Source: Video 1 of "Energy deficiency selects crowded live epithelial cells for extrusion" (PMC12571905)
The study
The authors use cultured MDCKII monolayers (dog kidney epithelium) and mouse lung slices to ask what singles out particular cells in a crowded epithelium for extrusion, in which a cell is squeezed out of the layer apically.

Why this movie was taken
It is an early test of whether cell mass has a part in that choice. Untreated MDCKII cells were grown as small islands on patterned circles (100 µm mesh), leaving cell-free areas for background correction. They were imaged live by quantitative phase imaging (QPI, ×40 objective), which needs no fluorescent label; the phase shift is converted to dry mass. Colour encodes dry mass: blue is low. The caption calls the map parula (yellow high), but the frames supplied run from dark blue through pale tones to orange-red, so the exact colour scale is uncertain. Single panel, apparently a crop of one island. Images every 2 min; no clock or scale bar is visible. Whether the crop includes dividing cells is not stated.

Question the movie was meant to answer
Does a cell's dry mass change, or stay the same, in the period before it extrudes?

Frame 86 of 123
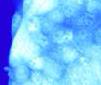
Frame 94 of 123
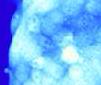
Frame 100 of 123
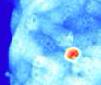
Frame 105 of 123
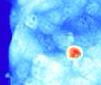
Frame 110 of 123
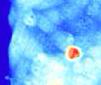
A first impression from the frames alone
Extrusion in two density steps: a fast rise, a partial reversal, then collapse. Seen: the cell turns into a sharply bordered oval by frame 91 and is compact and dense at 94-95. At 98 it is a paler, slanted pear, and by 100 it is a small sphere with the highest mass per area in the field. The rise is too fast for synthesis, and the partial reversal means the collapse is not just the end of one steady contraction. Inference: a brief reversible event, such as water loss or a first actomyosin pulse, comes before a second, irreversible step, so commitment may fall between frames 95 and 99. A cell of constant dry mass that loses water while its footprint shrinks would give the first step without any mass change.

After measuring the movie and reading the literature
Extruding cell condenses, pales briefly, then collapses
In the one kidney cell filmed this way, density rose suddenly, fell back by about a quarter of that gain as the cell stretched, and then jumped as the cell became a ball within one frame; the source paper already prints these images and already describes live cells shrinking, relaxing and then leaving the layer.

This rests on one cell in one phase movie. What drives each step (water, myosin, or commitment to leave) cannot be tested here: there is no volume dye, reporter, inhibitor or raw phase data.

Live cells in a crowded kidney epithelium are pushed out of the layer, and this movie follows one. The first reader saw its density rise, partly fall, then jump, and that sequence is real. On an inverted colour index the brightest region sits at 40-43 until frame 90, reaches 58 at 95, drops to 54-55 at 97-98, and is 89 at 99. The drop is 20-29% of the first rise under every colour transform tried. None of 4,323 sham site-times combined such a rise and fall.

During the dip the cell lengthened from 16 x 15 to 22 x 11 pixels. The core sum fell 5.7% while a wider disc changed by under 1%. Core falls that size are common elsewhere, but none of 557 sham falls kept the wider sum so steady. The likeliest reading is a change of shape. Against it, the surrounding annulus had been rising since frame 90, gained on all sides and by more than the core lost, and a steeper colour scale gives a 3% fall in the wider disc. I therefore drop any claim of transfer into one neighbour.

True relaxation remains open. In the paper, cells shrink for minutes, relax for minutes, then mostly extrude 15-50 min after onset. Video 2 shows that order in one live cell, but with about half an hour between recovery and collapse. Video 6 shows a contraction without reversal, and Video 5 no clear reversal in the stills viewed. The apoptotic cell of Video 3 shrinks steadily. So the sequence appears in one of five other movies, in a different signal.

The paper already shows the event. Extended Data Fig. 1b has stills matching frames 83, 91, 97, 98 and 99, the pear included, and 1c plots a rise to 347 pg at -6 min and a fall to about 243 pg. The text says dry mass does not change; contraction, overlap or outlining error could explain the plotted swing better than growth and loss (inference).

Commitment between frames 95 and 99 is not supported: only 8 of 750 filmed cells shrank without extruding, which points to the first shrink. What is left as new is small: a brief elongation with a density dip just before collapse, in one cell.

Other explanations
1. True relaxation after water loss, as in Fig. 1b,e: about 25%. For: most relaxation times in Fig. 1b are a few minutes, so a 2-4 min dip fits; Video 2 recovers over about 6 min. Against: here collapse follows at once, while in Video 2 the recovered state lasts about 27 min; the cell narrows in one axis rather than re-spreading.
2. A first actomyosin pulse: about 10%. For: pulsed contraction is described in fly tissue. Against: early shrinkage persists under Y-27632 and blebbistatin. Untested here.
3. Measurement only (overlap with neighbours, phase error in a steep cell, lossy colour): about 10%. For: neighbouring tissue brightens throughout; the paper's plotted mass goes from about 200 to 347 to 243 pg in about 20 min, too fast for growth and loss. Against: elongation is plain in the frames and no sham matches the peak sequence.
4. Mitotic rounding: very unlikely, no division in the remaining 24 frames.
Commitment between frames 95 and 99 is not supported: the paper reports only 8 of 750 cells filmed shrank without extruding, which points to the first shrink. This movie, with one cell, cannot test it.

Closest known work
Nearest: PMC12571905 (source, opened). Same: cell type, shrink-relax-extrude order, apparently the same cell in Extended Data Fig. 1b,c. Differs: relaxation is scored from phase-bright junctions, and the fall in the phase plot is not linked to it. Left as new: only the description of a 2-4 min elongation with a density dip just before collapse, in one cell.
PMC8860846 (review, passages read): pulsed contraction may shrink the apical surface in fly extrusion; different tissue, no density.
PMC7810754 (passages read): neighbours' basal protrusions and purse-string in MDCK extrusion; apoptotic and mainly laser-induced, no phase density.
PMC7987746 (pulsatile contractions in apoptotic extrusion): not open, so a lead only.
Five searches gave no other phase-imaging study of extrusion among their top hits.

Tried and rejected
Directed transfer of mass into the lower-right neighbour: withdrawn. That neighbour brightens from about frame 90 on, not just during the dip, and all annulus sectors gain. Watershed outlines jumped between 71 and 254 px, so their totals were dropped. Low-threshold areas merged with neighbours from frame 95. Global defocus and repeated frames do not explain the dip. Absolute dry mass was not attempted: the colours do not match the stated map and the size of the wide-area gain depends on the scale.

